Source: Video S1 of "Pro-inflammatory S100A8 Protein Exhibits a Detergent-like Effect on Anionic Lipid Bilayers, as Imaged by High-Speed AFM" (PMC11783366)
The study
The authors use high-speed atomic force microscopy (HS-AFM), impedance spectroscopy and dye-leakage assays to test whether and how the pro-inflammatory calcium-binding protein S100A8 acts on artificial lipid membranes of different composition.

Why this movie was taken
It is the test on a membrane of brain total lipid extract (BTLE). There are no cells and no fluorescent labels. Lipid vesicles were fused onto mica, and an area showing both membrane and bare mica was chosen. At the start the bright, raised area is the bilayer and the dark, lower area is mica; colour reports height (brighter is higher). S100A8 without added calcium is injected into the fluid cell to 10 µM (10 mM HEPES/NaOH, pH 7.4, 22 °C); t = 0 is the injection. Single panel, one scan per 5 s, 200 × 200 pixels. The opening frame carries no clock; the last reads 00:12:50. Scale bar 200 nm.

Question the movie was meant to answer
After S100A8 is added, does anything change on the membrane, at its edges or on the mica, and if so where and when?

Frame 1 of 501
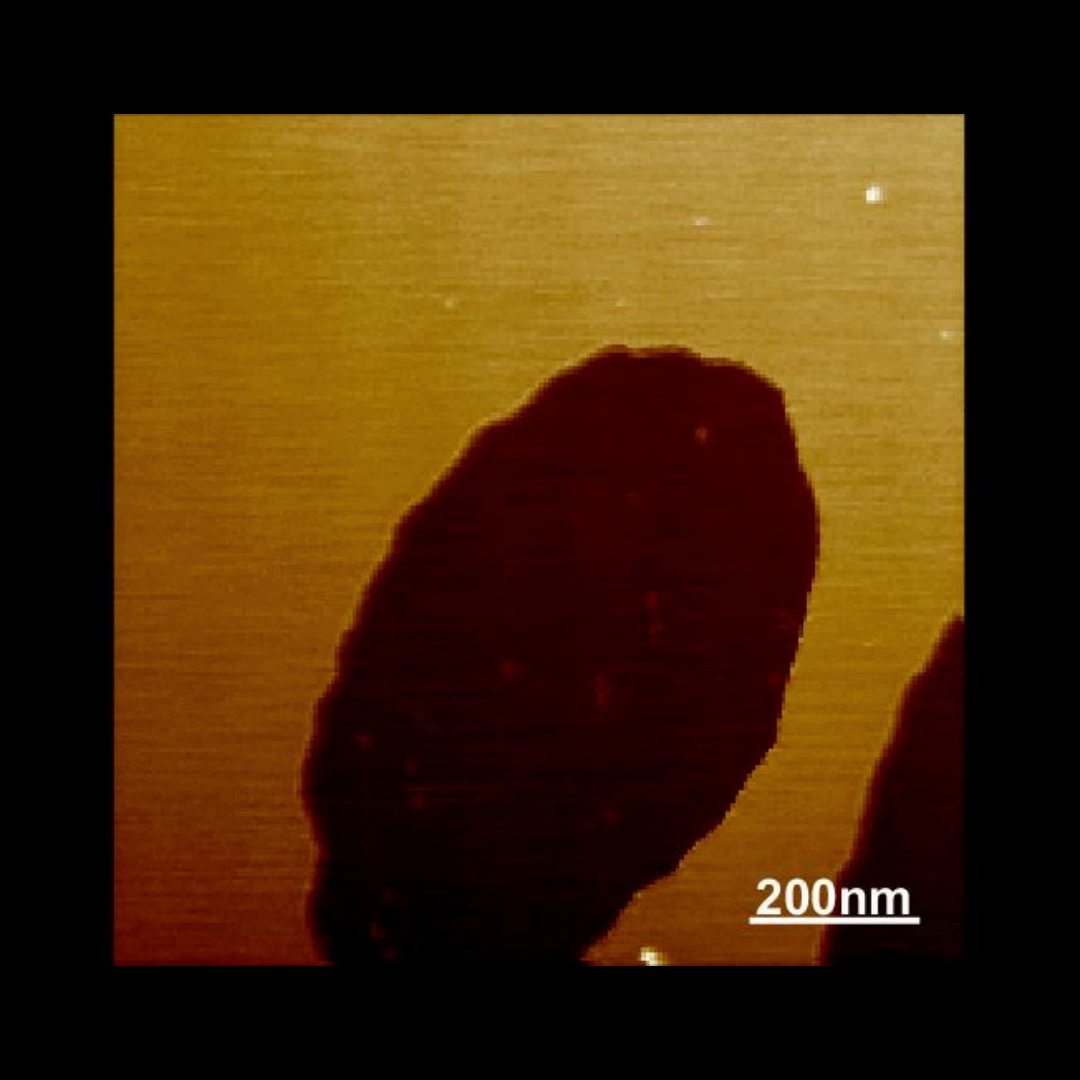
The system is a single lipid bilayer, formed when vesicles of brain lipid fused and spread on mica. Brain total extract is a mixture that includes zwitterionic and negatively charged phospholipids, so a protein could bind its headgroups, insert into it or disrupt it. Where the sheet ends, lipids probably curve over to shield their tails from water. This costs energy (line tension) and makes edges a likely weak point for attack. S100A8 is a small EF-hand protein, abundant in neutrophils, that acts as an alarm signal when released. Here it is added without extra calcium, so the test is whether it acts on lipid alone, with no receptors or cell machinery.

The membrane now looks intact and fluid-like. It is continuous and nearly featureless, with no pores or separate height domains; its gradual height gradient also runs across the mica, so it is probably scan tilt. Smoothly curved edges bound a defect roughly 600 nm wide and part of a second, leaving a bilayer bridge under about 200 nm across between them. A few tall particles on the bilayer may be unfused vesicles or aggregates, and the faint specks on the mica may be residual lipid or adsorbed molecules. With no clock shown, I take this as the baseline, with no clear sign of protein action.

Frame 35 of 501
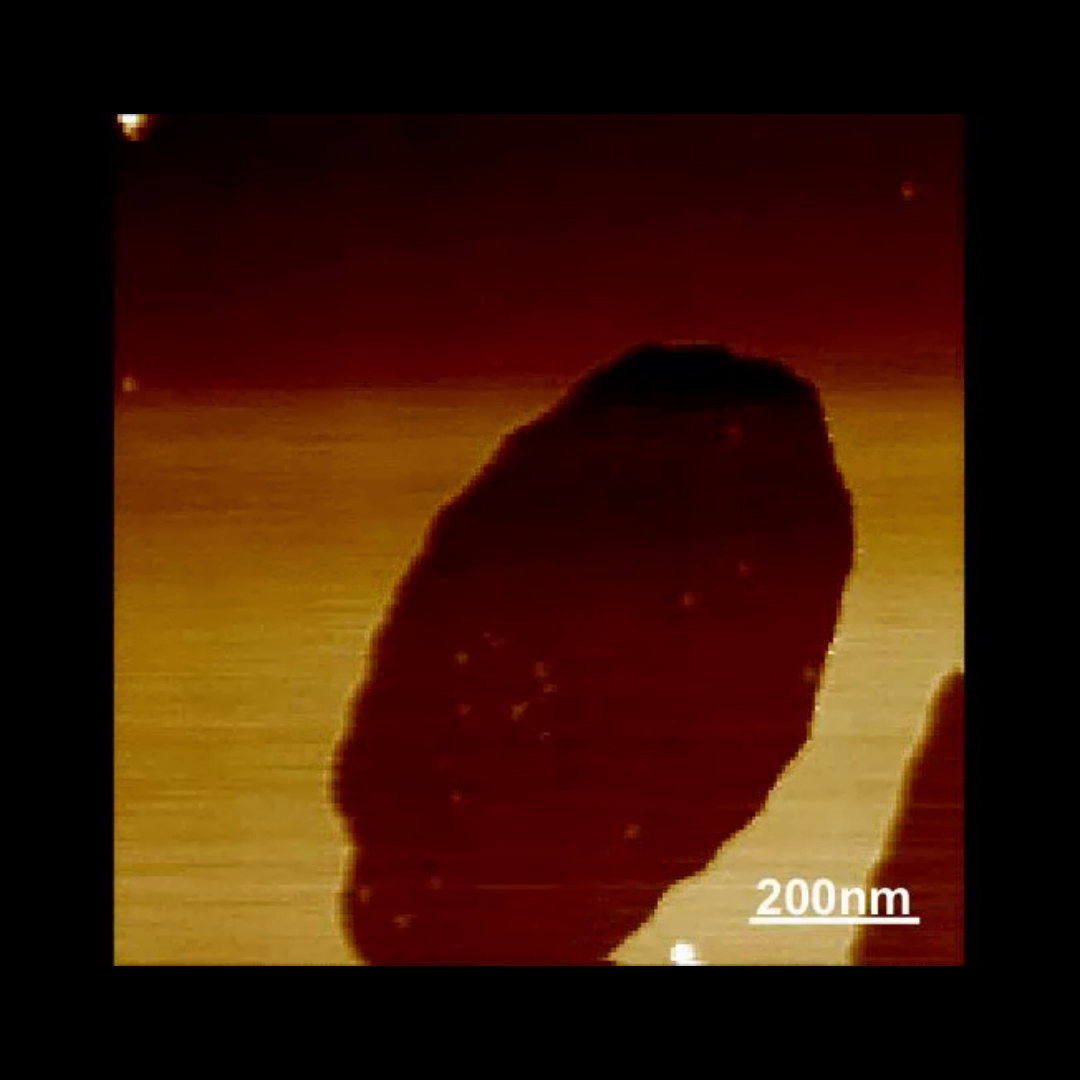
The bilayer is still holding together, with no sign yet that S100A8 is attacking it. The defect and neighbouring sheet edge move together by about 40 nm, which is stage drift, and the bilayer bridge between them keeps its width. Line tension is probably still balanced by the sheet's adhesion to mica, so the rim neither retracts nor closes the hole. The sheet has no pores or new domains.

The sudden drop in apparent height near the defect's far end is not membrane thinning: it crosses bilayer and mica alike along the scan line. It could mark a disturbance from the injection, but without a clock I cannot tell whether protein has arrived.

The mica is the one place that may be changing. A loose group of specks, roughly 100 nm across, is now clear inside the defect, where earlier scans showed only scattered ones. These could be protein or lipid debris adsorbing to the exposed mineral, but the shifted contrast may also have revealed specks already there, so persistence is the test.

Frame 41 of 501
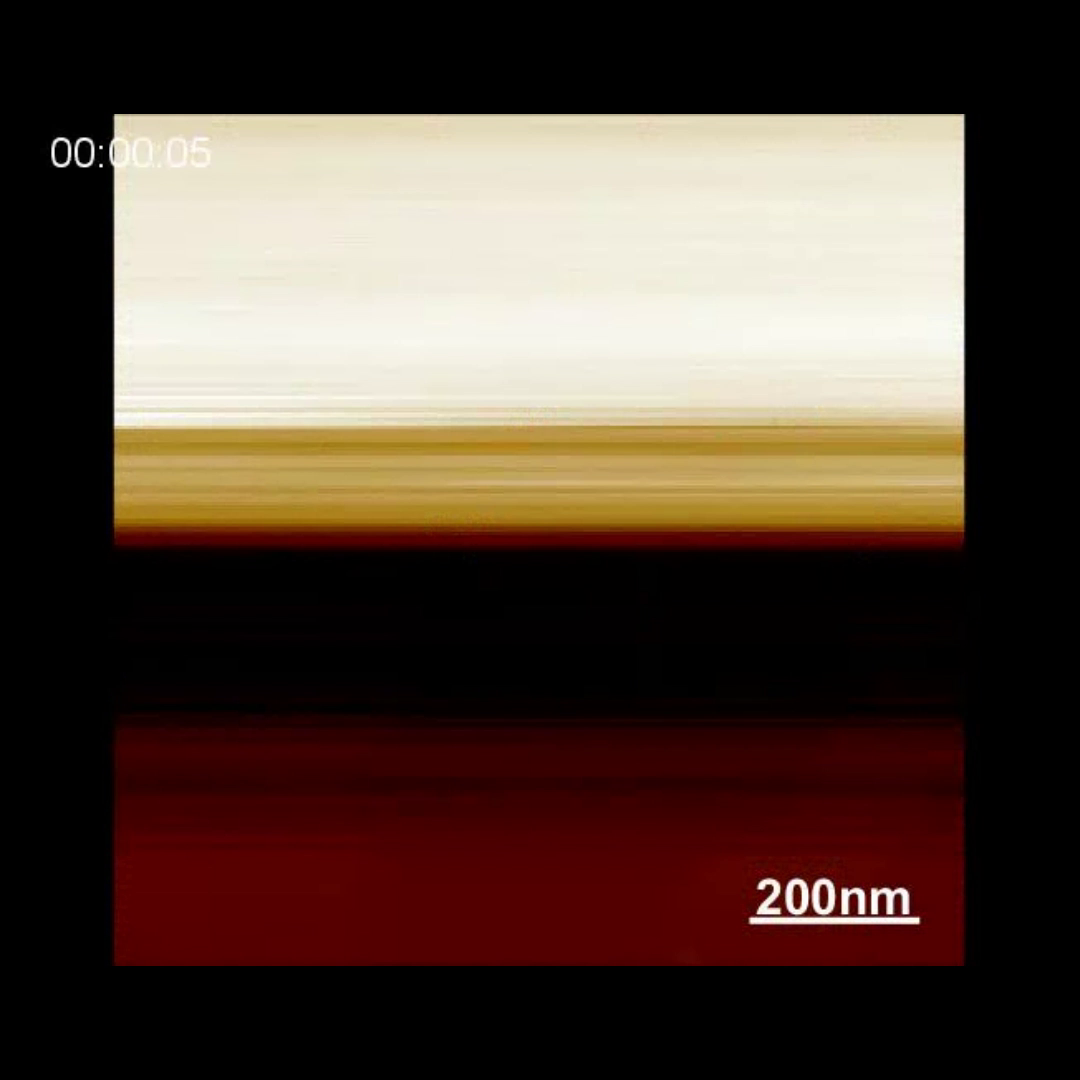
S100A8 has only just entered the fluid: the clock starts within this interval and now reads 5 s, so the membrane's response cannot be read yet. The scan stamped 0 s still shows the bilayer intact, with the same defect outline and bridge and no pores, making it the last clear reference for the sheet. In the 5 s scan, edges, mica and particles all vanish into bands spanning the whole scan width. The injected liquid has probably disturbed the cantilever or its height feedback, so this is lost tracking, not a dissolved or thickened bilayer. Flow is probably also carrying protein toward the surface, since diffusion alone would take minutes or longer to cross even a millimetre.

The clock corrects my last note: the specks on the mica and the height step came before t = 0, so neither can be credited to this S100A8 injection. The speck group is already much fainter at 0 s, which may reflect loosely held debris or just lower contrast.

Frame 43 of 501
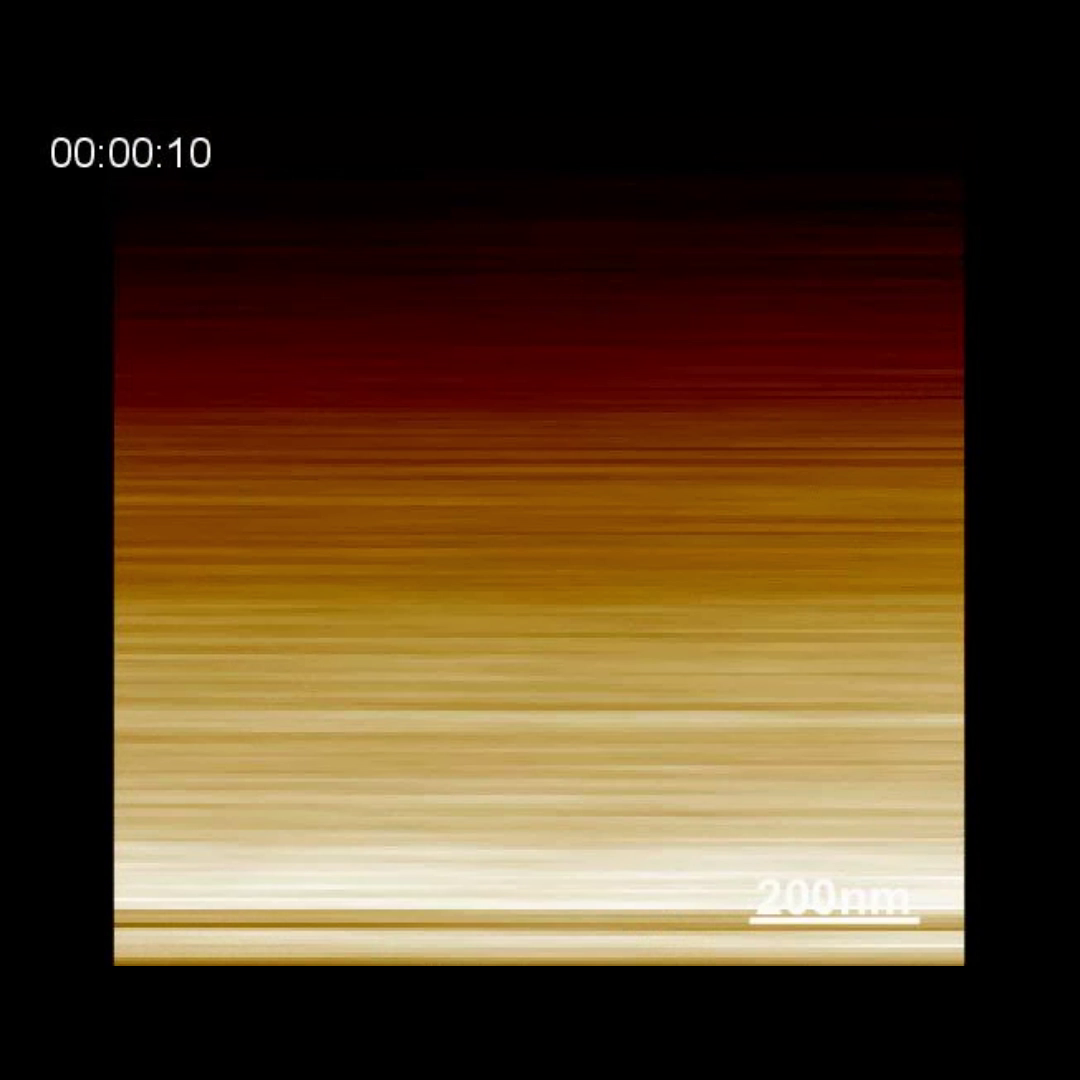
The membrane's response is still hidden 10 s after S100A8 was injected, so nothing can yet be said about whether the protein has bound, inserted or stayed in solution. Any scan line crossing from bilayer to bare mica should show a step of roughly 4-5 nm, the usual thickness of a supported bilayer, yet each line is almost uniform from end to end. The tip is therefore probably not following the surface. The abrupt bands at 5 s have given way to a more gradual ramp with fine streaks, which fits a cantilever drifting as the liquid mixes and settles, not lipid thickening or protein piling up.

The gap matters because protein carried in by flow could already be touching headgroups, edges or mica, and fast early binding would go unseen. The first readable scan should be compared with the one at 0 s, allowing for any shift in the imaged area.

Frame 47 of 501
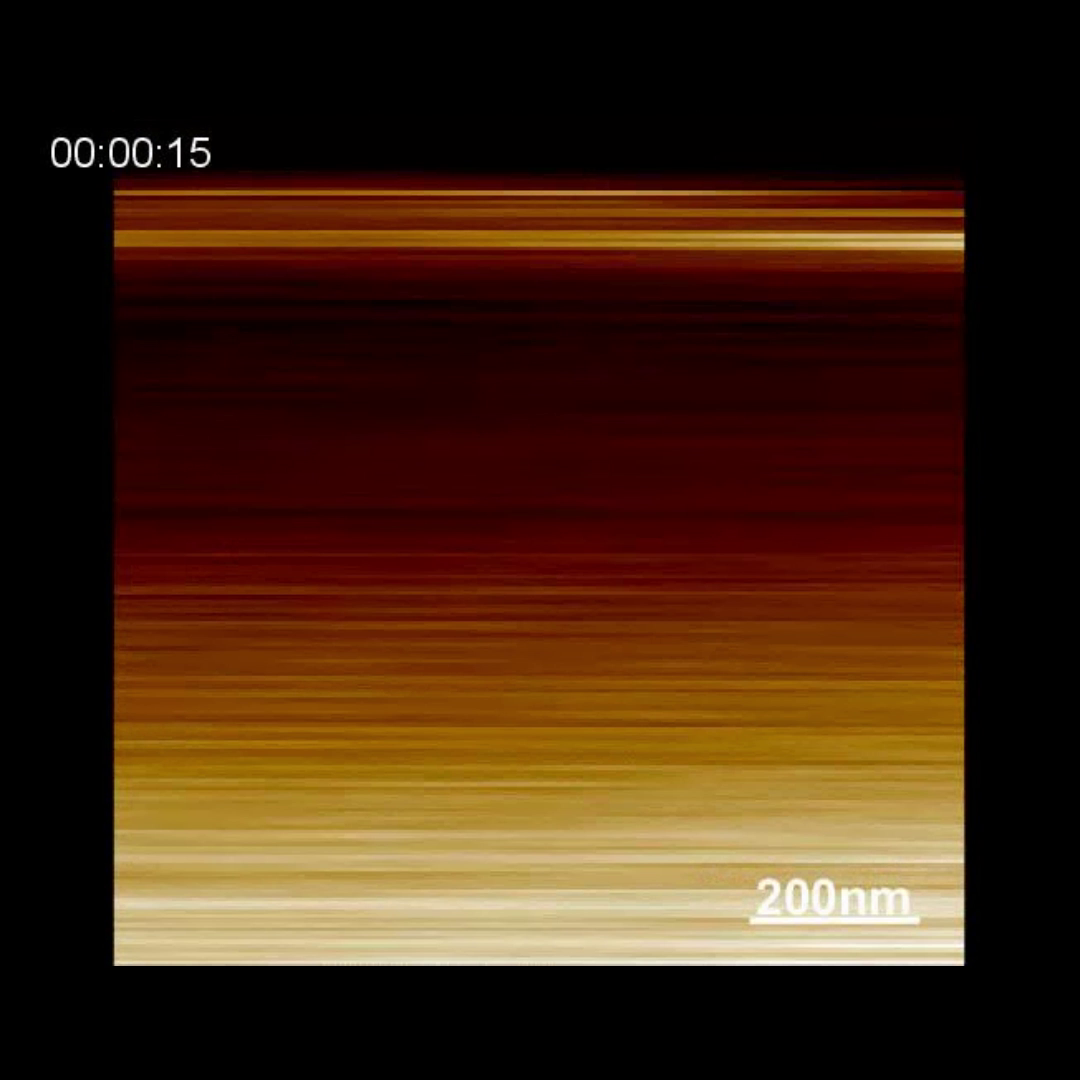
The bilayer is still out of view at 15 s, so S100A8's first contact with lipid or mica, if it has happened, goes unrecorded. No sheet edge, defect or particle interrupts the scan lines, which stay nearly uniform from side to side. Abrupt bands have returned in one part of the scan before giving way to another smooth ramp. This weakens my suggestion that the disturbance was simply settling: the liquid or the cantilever is probably still being jolted.

The blind period now covers three successive scans. A protein this small, with a dimer only a few nanometres across, could bind headgroups or mica within seconds of reaching them, so an early adsorption step may be missed. Slower effects, such as growing pores or retreating edges, should still show as differences from the 0 s scan once tracking returns. Nothing here favours binding over no binding.

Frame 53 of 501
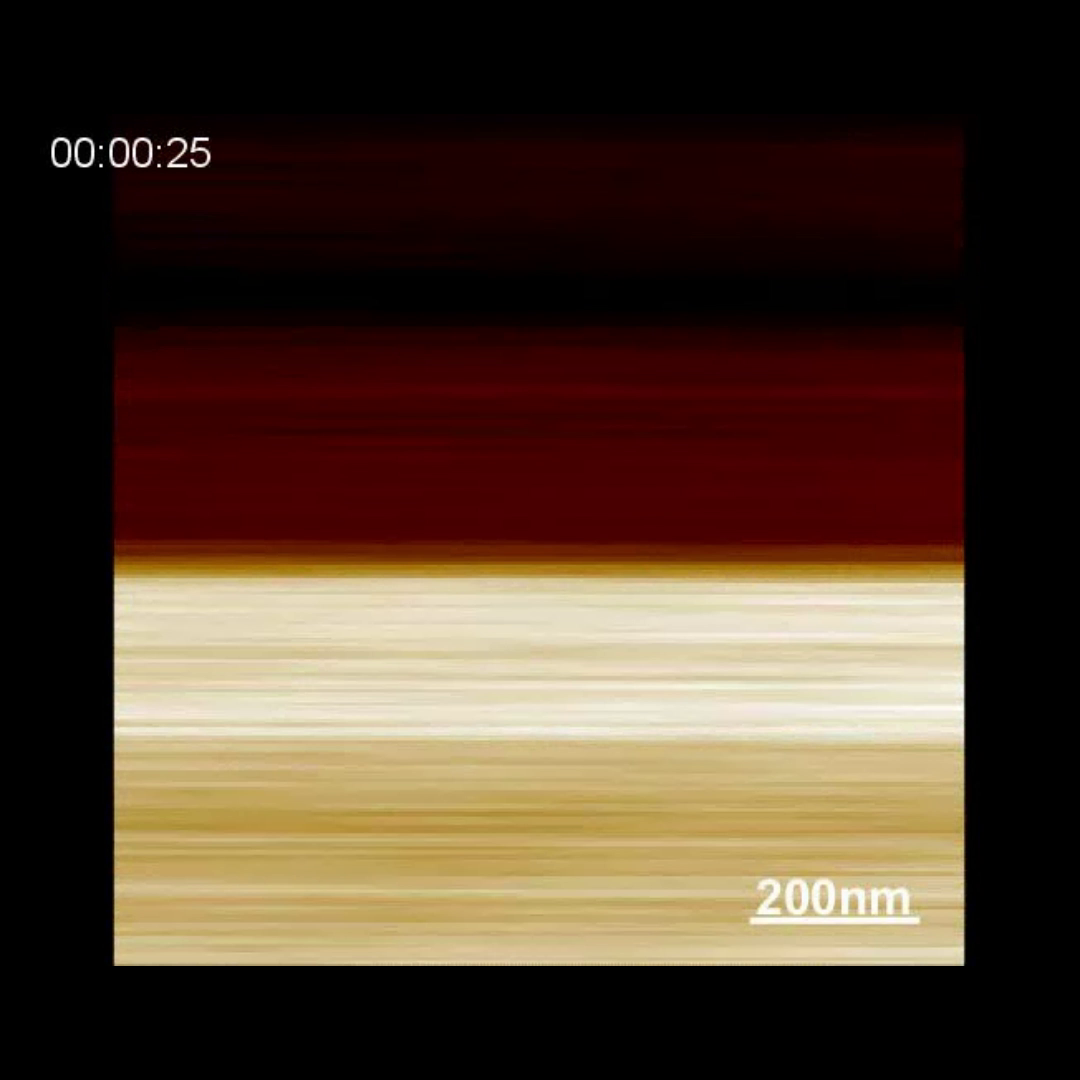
The bilayer and any S100A8 on it remain unreadable at 20 and 25 s, so the system's state is unknown rather than unchanged. The sharp step at 25 s is not a membrane edge: it runs straight along the scan line across the full width, whereas this sheet's rims were curved and closed around the defect. The jumps and plateaus more likely record the cantilever still being disturbed by the injected liquid.

The blind period now spans five scans. By my estimate, once fluid near 10 µM reaches the surface, diffusion could deliver enough of this small protein to cover it within about a second. If mixing was good, supply is then probably no longer limiting, and binding would depend on S100A8's affinity for headgroups, rims or mica. The first readable scan may therefore show a surface already exposed to protein for some time, not the start of its action.

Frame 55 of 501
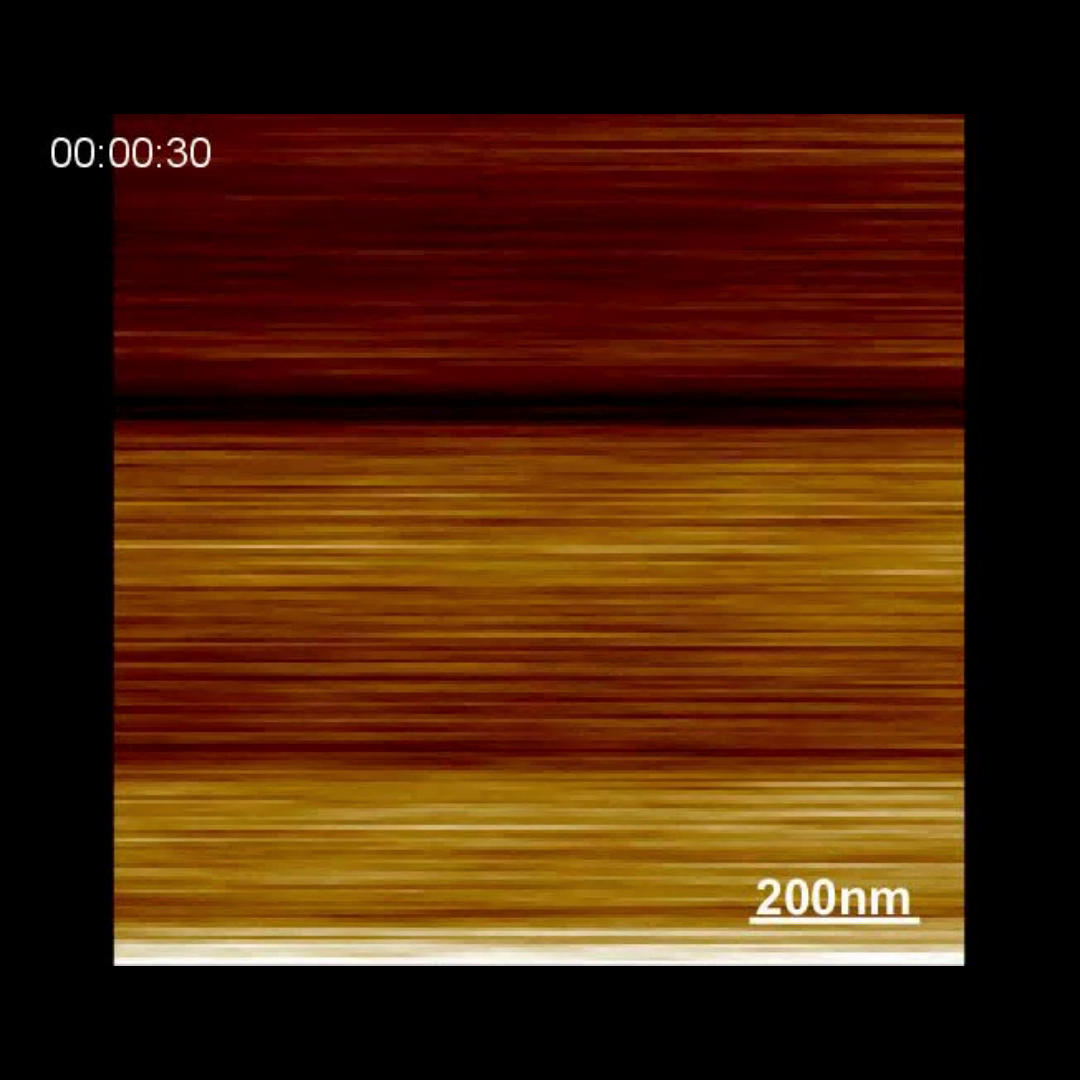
The bilayer is still not being read at 30 s, so there is no evidence yet for or against S100A8 acting on it. The finer streaks now visible are not protein strands or a roughened membrane: they run along the scan direction and do not line up from one line to the next. With lines about 5 nm apart, a bilayer rim, a protein cluster or a pore tens of nanometres wide should recur at nearly the same place over several neighbouring lines, and none does. A lone S100A8 dimer would span only about one line and could not be told from this noise.

The broad jumps seem smaller than at 25 s, perhaps because the liquid is calming, although a rescaled height range would look the same. The blind period now covers six scans, and any protein at the surface has had longer to bind unseen.

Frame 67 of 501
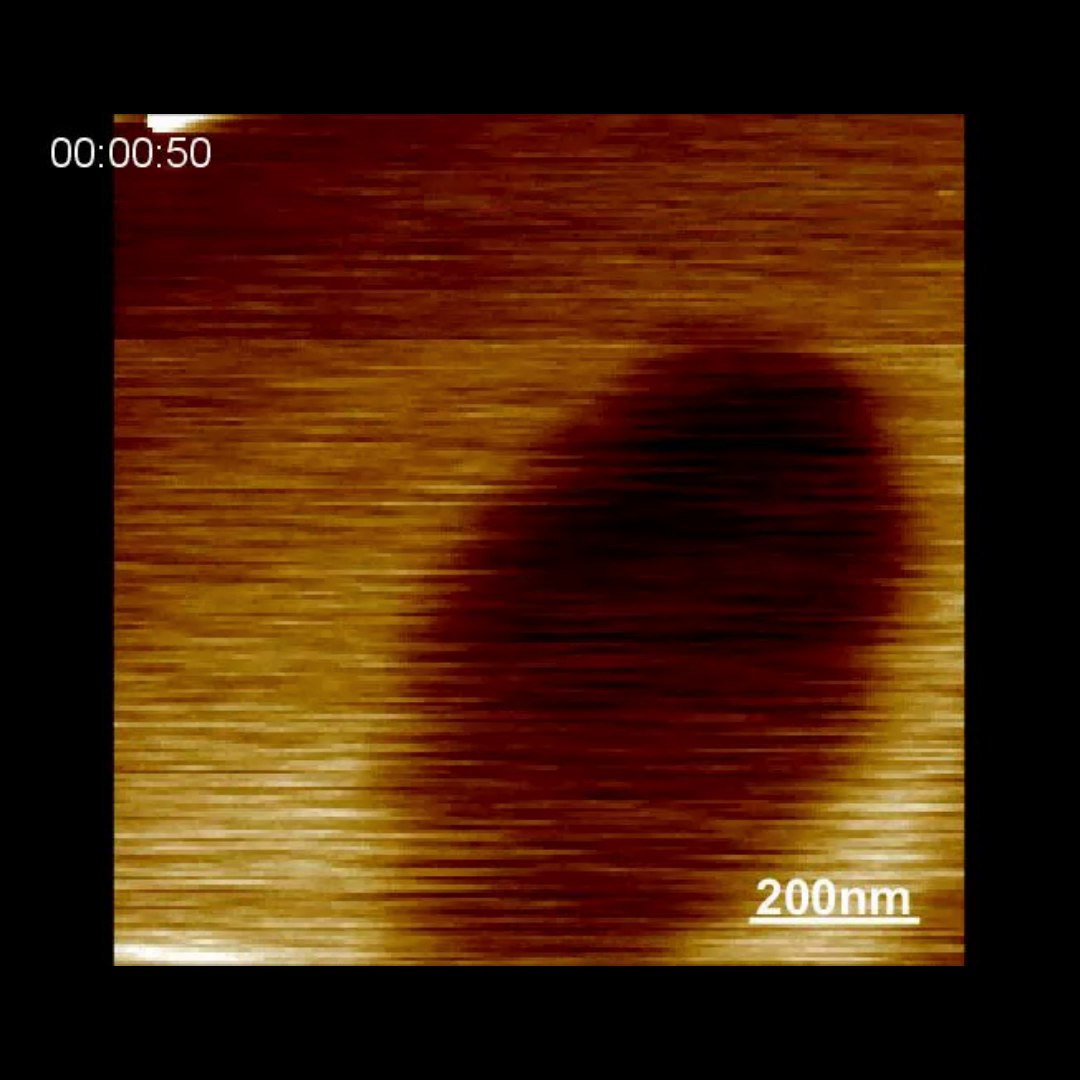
The bilayer has come through the first 50 s of S100A8 exposure without wholesale dissolution: raised membrane again surrounds a smoothly curved patch of lower mica. The sheet was still unreadable at 35 and 40 s. At 45 s a faint depression recurs over neighbouring lines, and by 50 s the rim can be followed, so tip tracking is returning; the defect did not open in those few seconds.

At about 550-600 nm across, this is probably the defect seen at 0 s, shifted in the field. It runs out of view at one end, and the bridge and second defect cannot be recognised, so I cannot yet say whether the rim has retracted or the holes have merged. A rounded outline still fits line tension smoothing a fluid edge.

Streaks and a blurred rim would hide small pores, protein along the edge or a thin layer on mica, so early binding remains possible. The tall object near the scan corner may be an earlier particle rather than new protein.

